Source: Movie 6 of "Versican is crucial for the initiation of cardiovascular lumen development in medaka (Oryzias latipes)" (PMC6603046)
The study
The authors screened ENU-mutagenised medaka (Oryzias latipes) for embryos with altered cardiovascular development. They characterise one recessive mutant, called lht, and examine the part played by the extracellular matrix proteoglycan versican in heart and vessel development. Medaka embryos are transparent and develop outside the mother, so the heart can be filmed live.

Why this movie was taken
It is part of the basic description of the mutant, and a matching movie shows a wild-type embryo at the same stage. It is live imaging of a homozygous lht embryo at about 60 hours post-fertilization, carrying the transgene Tg(fli1:GFP). GFP (green) marks endothelial cells, including the endocardial cells that line the heart. There is a single panel, one fluorescence channel, with no labels. The frame interval, total duration, playback speed, scale and orientation are not given in the caption or printed in the frames.

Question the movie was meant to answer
What are the shape and motion of the endocardium in a living lht embryo at this stage?

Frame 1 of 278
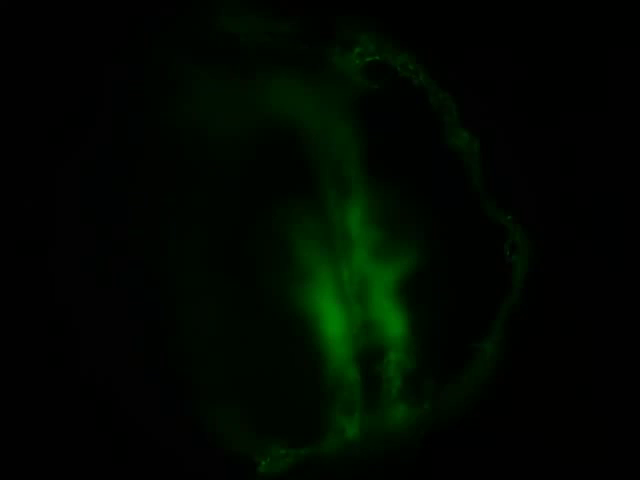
The endocardium is the inner endothelial lining of the embryonic heart, and fli1:GFP lets us follow it beneath an unlabelled myocardium. Between these layers lies cardiac jelly, a hydrated extracellular matrix that normally contains versican. Myocardial contraction squeezes the jelly and drives the lining inward, pushing blood from the venous inflow through atrium and ventricle to the outflow tract; as the tube loops and its chambers balloon, the endocardium reshapes with it. The movie asks what form this lining takes in an lht homozygote and how it moves with each beat.

In this embryo the endocardium is probably the slender, rather straight tube that runs from the faint stretch near the embryo's margin down to the two broad bands, with no clear division into rounded atrium and ventricle. Its GFP is densest partway along, where the lumen looks narrow. Medaka hearts form over the yolk in front of the head, so the faint end is probably the venous pole and the blurred broad bands are probably head vessels and tissue below the focal plane. The dark space around the tube would include unlabelled jelly, myocardium, body cavity and yolk, which GFP alone cannot separate, so an enlarged pericardium is only a possibility. The thin curved outer layer is probably yolk-surface endothelium seen edge-on. One frame cannot show the contraction phase or whether blood is flowing.

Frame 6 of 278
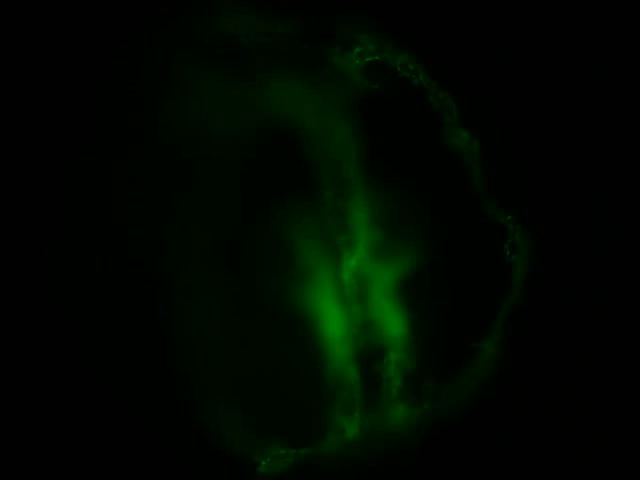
A contraction is sweeping along the heart tube toward the broad bands, pinching the endocardium as it goes. The dense GFP patch partway along the tube marks the pinch: it moves lengthwise step by step and, by this frame, has become a sharper, brighter fold just beside the bands. Behind it, toward the faint stretch, the two sides of the lining already separate again around a dark lumen. The myocardium is therefore probably contracting and relaxing in sequence, as in a peristaltic tube. In medaka linear hearts a wave normally starts at the atrial inflow and travels the whole tube [PMC11346936]. The brightness comes from walls brought together, and perhaps carried into focus; it need not mean more cells or more GFP.

The two broad bands, their attachment at the embryo's edge and the outer curved layer barely move, so this is not drift of the whole embryo. The bands are more likely stationary head tissue than part of the beating heart. The wave's direction is clear, but blood is unlabelled, so flow remains unproven.

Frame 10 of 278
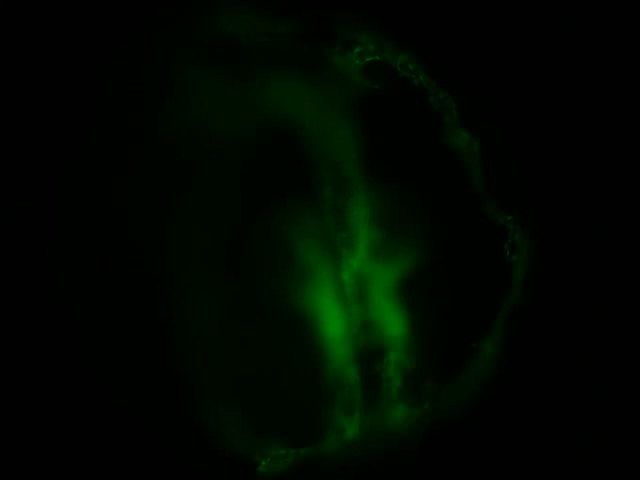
The contraction has reached the visible end of the heart tube, and there it slows and fades. The fold beside the broad bands stays almost where it was but becomes softer and dimmer, as expected if the myocardium around it is starting to relax. Upstream, the pinch has already passed, so the lining has been free to reopen: its dark lumen widens gradually while the wall opposite bows outward. Relaxation thus starts at the faint end and reaches the fold last, in the same order as the contraction.

The wave may really slow here, or the tube may turn down beneath the head so that its advance is seen foreshortened; a small tilt out of focus would also dim the fold. The broad bands and their attachments still do not move, and no contraction is visible in them.

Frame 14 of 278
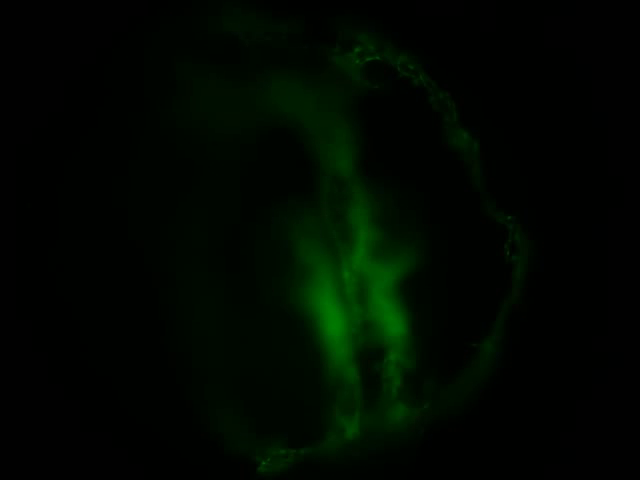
The endocardium beside the broad bands finishes relaxing just as the next contraction enters the tube from its far end. The bunched fold thins, and its side away from the brighter wall draws out into a fine, nearly straight strand. Between that strand and the brighter wall the elongated lumen is now at its clearest, probably refilled, although blood itself is unlabelled.

At the far end of this space, the faint stretch becomes narrower and gains a dense GFP patch. The patch is a newly arriving pinch, because it appears from the upstream side while the earlier wave is fading beside the bands. As it appears, the lumen near the fold becomes darker and wider, so the incoming contraction is probably pushing fluid into the relaxed part ahead of it.

The broad bands remain still throughout, which again suggests stationary head tissue rather than heart.

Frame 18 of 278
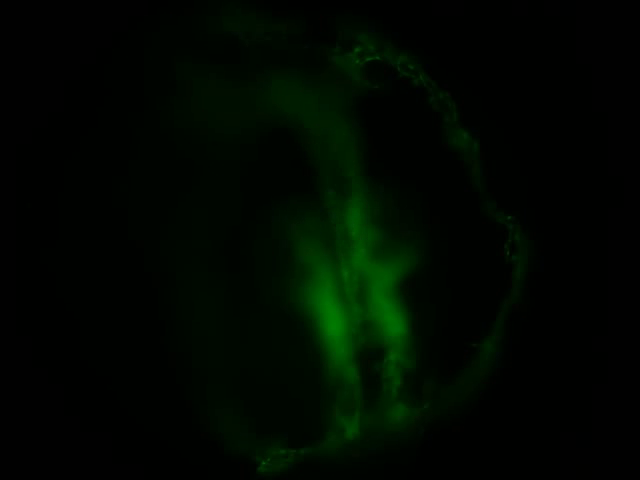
A second contraction is running down the endocardium toward the broad bands. The dense patch at the far end leaves the faint stretch and moves along the tube, and by this frame it lies midway. As it passes, the fine strand draws in against the brighter wall and the lumen between them closes from the far end. The lumen just ahead of the pinch is still open, and the fold beside the bands has not yet formed again. This repeats the first wave, so it is a heartbeat rather than a single twitch.

The faint stretch behind the pinch has already darkened inside, as if its lumen were reopening. Two chambers beating in turn would close one after the other; here one narrow constriction moves without a visible pause, which fits a single peristaltic wave better. Lengthwise pulling and focus change may add to the appearance, and blood flow remains unknown. The broad bands stay still through this second contraction too.

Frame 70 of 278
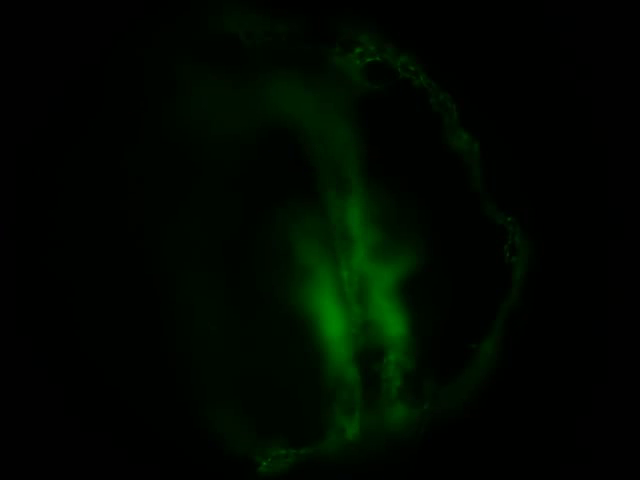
The heart in this lht embryo is beating regularly, and the endocardium repeats the same travelling pinch each time, with one cycle taking about 17 to 18 frames. Each wave first shows as a dense patch in the faint stretch, crosses the tube, and arrives as a fold beside the broad bands roughly eight to ten frames later. The fold then softens slowly while the lumen upstream refills, and the next wave enters only as the fold has nearly gone. In this frame a wave is again midway, with the lumen behind it dark and reopened.

Every stretch of the tube closes briefly and stays open for most of the cycle, so it has time to fill. The faint stretch opens while its neighbour is bunched because the wave has moved on, so two separately beating chambers are not needed to explain the pattern.

At matching phases the lining keeps the same slender form, and the broad bands stay fixed. Rhythmic, ordered contraction therefore persists in a heart showing no obvious chamber ballooning in this view; whether it moves blood effectively remains unknown.

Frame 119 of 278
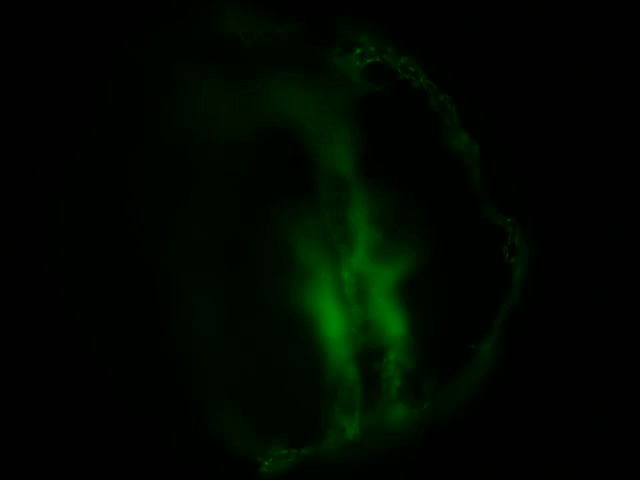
The endocardium keeps its rhythm and shape across this interval, with a cycle of about 17 to 18 frames and the same slender lining at matching phases. The contraction machinery is therefore stable over these beats, with no sign of progressive dilation or arrest.

Within each beat the deformation is sequential along the tube. The pinch leaves the faint stretch and travels quickly toward the broad bands, closing the elongated lumen as it goes. The fold next to the bands becomes brightest several frames later, when the fine strand and dark space upstream are already re-emerging. Contraction therefore travels toward the bands, each region relaxing as the next one shortens, and endothelium merely carried through focus would be less likely to keep this order in every beat.

Reopening then continues, and the space stays clear for several frames until the next wave enters, as it is doing now. In medaka linear hearts such a wave normally starts at the venous inflow [PMC11346936], so the faint end is probably the venous pole. Blood is unlabelled, so forward flow remains unproven.

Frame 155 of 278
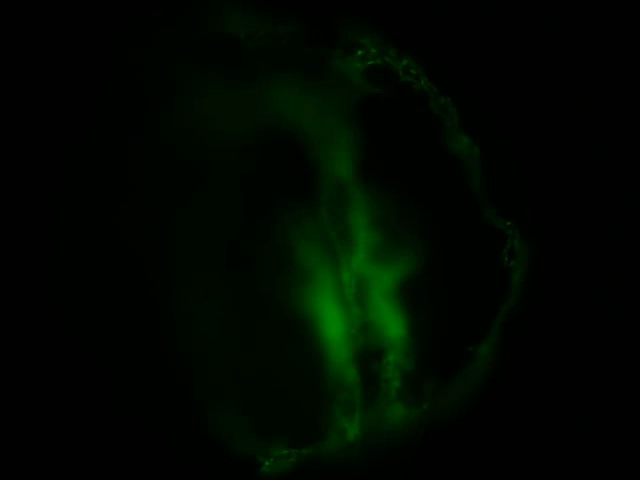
The endocardium has kept the same rhythm and resting form over about two more beats. It is again slender when open, with no new chamber bulge and no lasting loss of motion, so the elongated shape is a stable feature of this heart rather than one phase of its beat.

Both cycles repeat the same order. The pinch travels quickly from the faint stretch toward the broad bands, the fold there sharpens and peaks several frames later, and the strand and dark space re-emerge gradually upstream. In this frame the next pinch has just entered and the lumen ahead of it is clear. At the fold's peak, a short kink of the fine strand lies against the brighter wall. This suggests that opposite sides of the lining are pressed close together, probably emptying a small lumen, although overlap in depth could look the same.

A slower movement has also become visible: the thin outer endothelial layer and the tissue at the venous end creep inward, while the broad bands scarcely shift. Because it does not follow the beat, it is probably a slow contraction or settling of the yolk surface. Whether blood moves forward remains unknown.

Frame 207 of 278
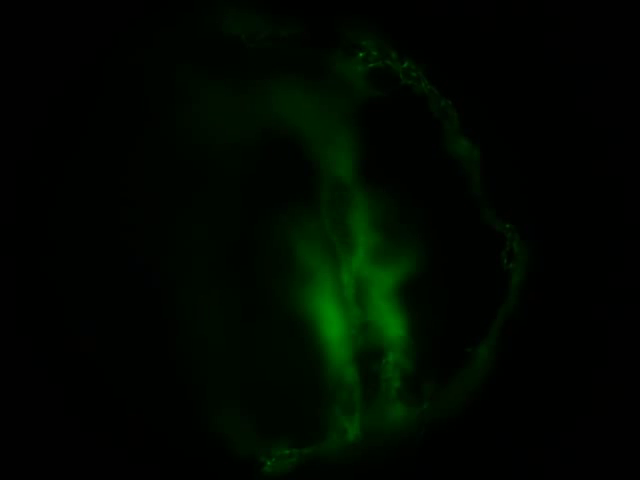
The heart is still beating at the same pace and the endocardium still reopens to the same slender form, so about three more beats have brought no slowing, dilation or lasting change in the lining's shape. One cycle again takes about 18 frames.

The latest beat shows how the tube fills. Just as a new pinch enters the faint stretch, the fine strand bows outward and the lumen ahead of it is at its widest, without forming a rounded chamber. The contracting upstream end is probably pushing a last volume into the relaxed part, much as an atrium does for a ventricle, although here one wave simply continues. The far lumen closes within about four frames, and the fold beside the bands is brightest roughly ten frames after the pinch entered. That order favours flow toward the bands, although unlabelled blood leaves it unproven.

The outer endothelial layer and the venous end have crept further inward, while the broad bands have shifted only slightly. The beat continues unchanged through this, so the slow movement does not visibly disturb conduction or contraction.

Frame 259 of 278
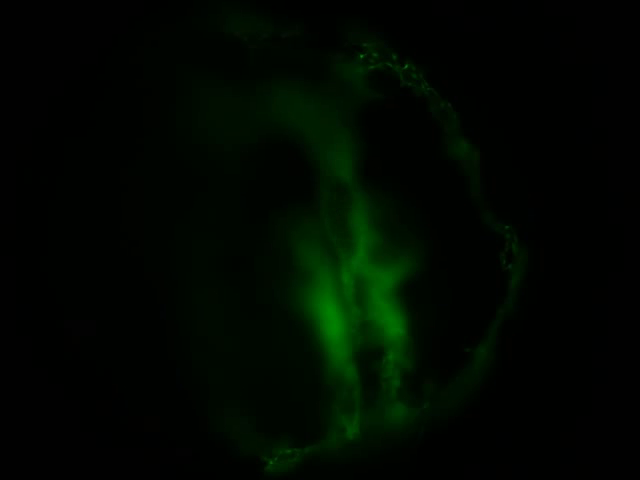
The lht heart keeps its pace for about three more beats, and the endocardium returns to the same slender form at the matching phase. Neither the lining's shape nor the size of its excursion shows a visible trend over the recording so far.

Each beat closes progressively. The pinch moves out of the faint stretch toward the broad bands while the lumen nearer the bands is still open. The brightest bunching of endothelium then travels along the wall, and the fold beside the bands peaks about nine or ten frames after the fullest phase. Meanwhile the far end of the space is already reopening.

This order fits a contraction sweeping toward the bands. The moving patch is a site of closure that passes along the tube, rather than a fixed atrioventricular junction being pulled to and fro: it does not travel back between beats, and the next one appears afresh in the faint stretch. A real atrioventricular boundary could still lie at the fold, where the wave seems to slow. Without a myocardial or blood label, that remains a guess.

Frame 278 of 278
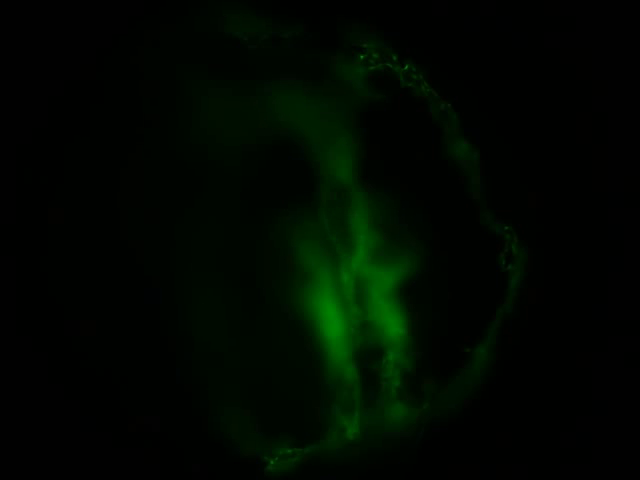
The heart completes one more beat, and its endocardium ends with a slender, slightly distended tube just as a new pinch appears in the faint stretch. In that last full beat the far lumen closes within about four frames of being fullest, and it is already reopening when the fold beside the broad bands reaches its brightest, about ten to twelve frames after fullest filling.

That lag suggests a function: a late constriction at the fold would hinder backflow while the tube behind it relaxes. In medaka linear hearts a wave squeezing successive cross-sections moves blood without marked backflow before valves form [PMC11346936]. Bunching in depth, or a tube turning away beneath the head, could look the same, and unlabelled blood leaves flow unproven.

Over the whole recording, this lht heart beats steadily and sequentially, yet its lining stays slender and elongated, without a rounded chamber in this view. Altered versican-containing jelly could limit chamber shaping while sparing contractility, but this movie shows only the form and motion; the cause needs matrix data, and a second chamber hidden under the head cannot be excluded.

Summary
The lht heart beats as a regular peristaltic tube, with unlabelled myocardium probably deforming the fli1:GFP endocardium that lines it. About 16 contractions reach the end of the visible tube in 278 frames, one every 17 to 18 frames, without slowing or arrest; real time is unknown. Each beat is one travelling constriction. It first appears as a dense patch in the faint stretch, probably the venous end, while the lumen ahead is fullest (frames 14, 207 and 278). It then runs along the tube toward the broad bands, closing the lumen as it passes, and arrives as a bright fold beside them some eight to ten frames later. There it slows and fades, while the tube behind it reopens from the faint end. The next wave then enters upstream; no return stroke is visible. The broad bands do not beat, so they are probably head vessels and tissue out of focus. Between beats the lining always regains its slender form.

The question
The movie answers this partly. Its motion is clear: the endocardium is pinched in sequence from the faint end toward the bands and reopens in the same order. Frames 14 to 18, 70 and the sloping streaks in the kymograph show this. In other medaka, linear hearts also contract as a wave from the atrial inflow along the whole tube [PMC11346936]. Its shape is less certain. The visible lining is elongated and slender, distends slightly when full, and shows no rounded chamber. The matching wild-type embryo differs: its upstream tube narrows at a sharp junction into a rounded sac beside the head, which fills as the tube is pinched and then empties. Lack of such a sac is therefore the main visible difference, although focus and tilt differ between the two embryos and a second chamber could lie under the head here. GFP does not show blood flow or jelly thickness, and the movie cannot tie the shape to versican.

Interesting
First, the fold beside the bands stays bright after the lumen upstream starts reopening. It could be a late constriction that limits backflow before valves form. I am confident of the timing but unsure of the function, since a tube turning away in depth could look similar. Fast volumetric imaging with labelled red cells would test it.

Second, one constriction crosses the tube without a visible pause until it slows at the fold. The fold could mark an atrioventricular boundary that delays conduction, or simply the end of what is in focus. I am confident of the travelling constriction, less so of the slowing. A myocardial calcium or membrane reporter would show whether conduction slows there.

Third, the thin outer endothelial layer and the venous end creep inward and toward the head by about 2% of the embryo's width, mostly between frames 110 and 220, while the broad bands move much less. Rhythmic contractions of the medaka yolk surface have been described, so this could be yolk-driven motion; embryo settling or focus drift is also possible. I am confident that it is not drift of the whole field, but not of its cause. Longer recordings with the heart reversibly arrested and a surface-layer marker would distinguish these.

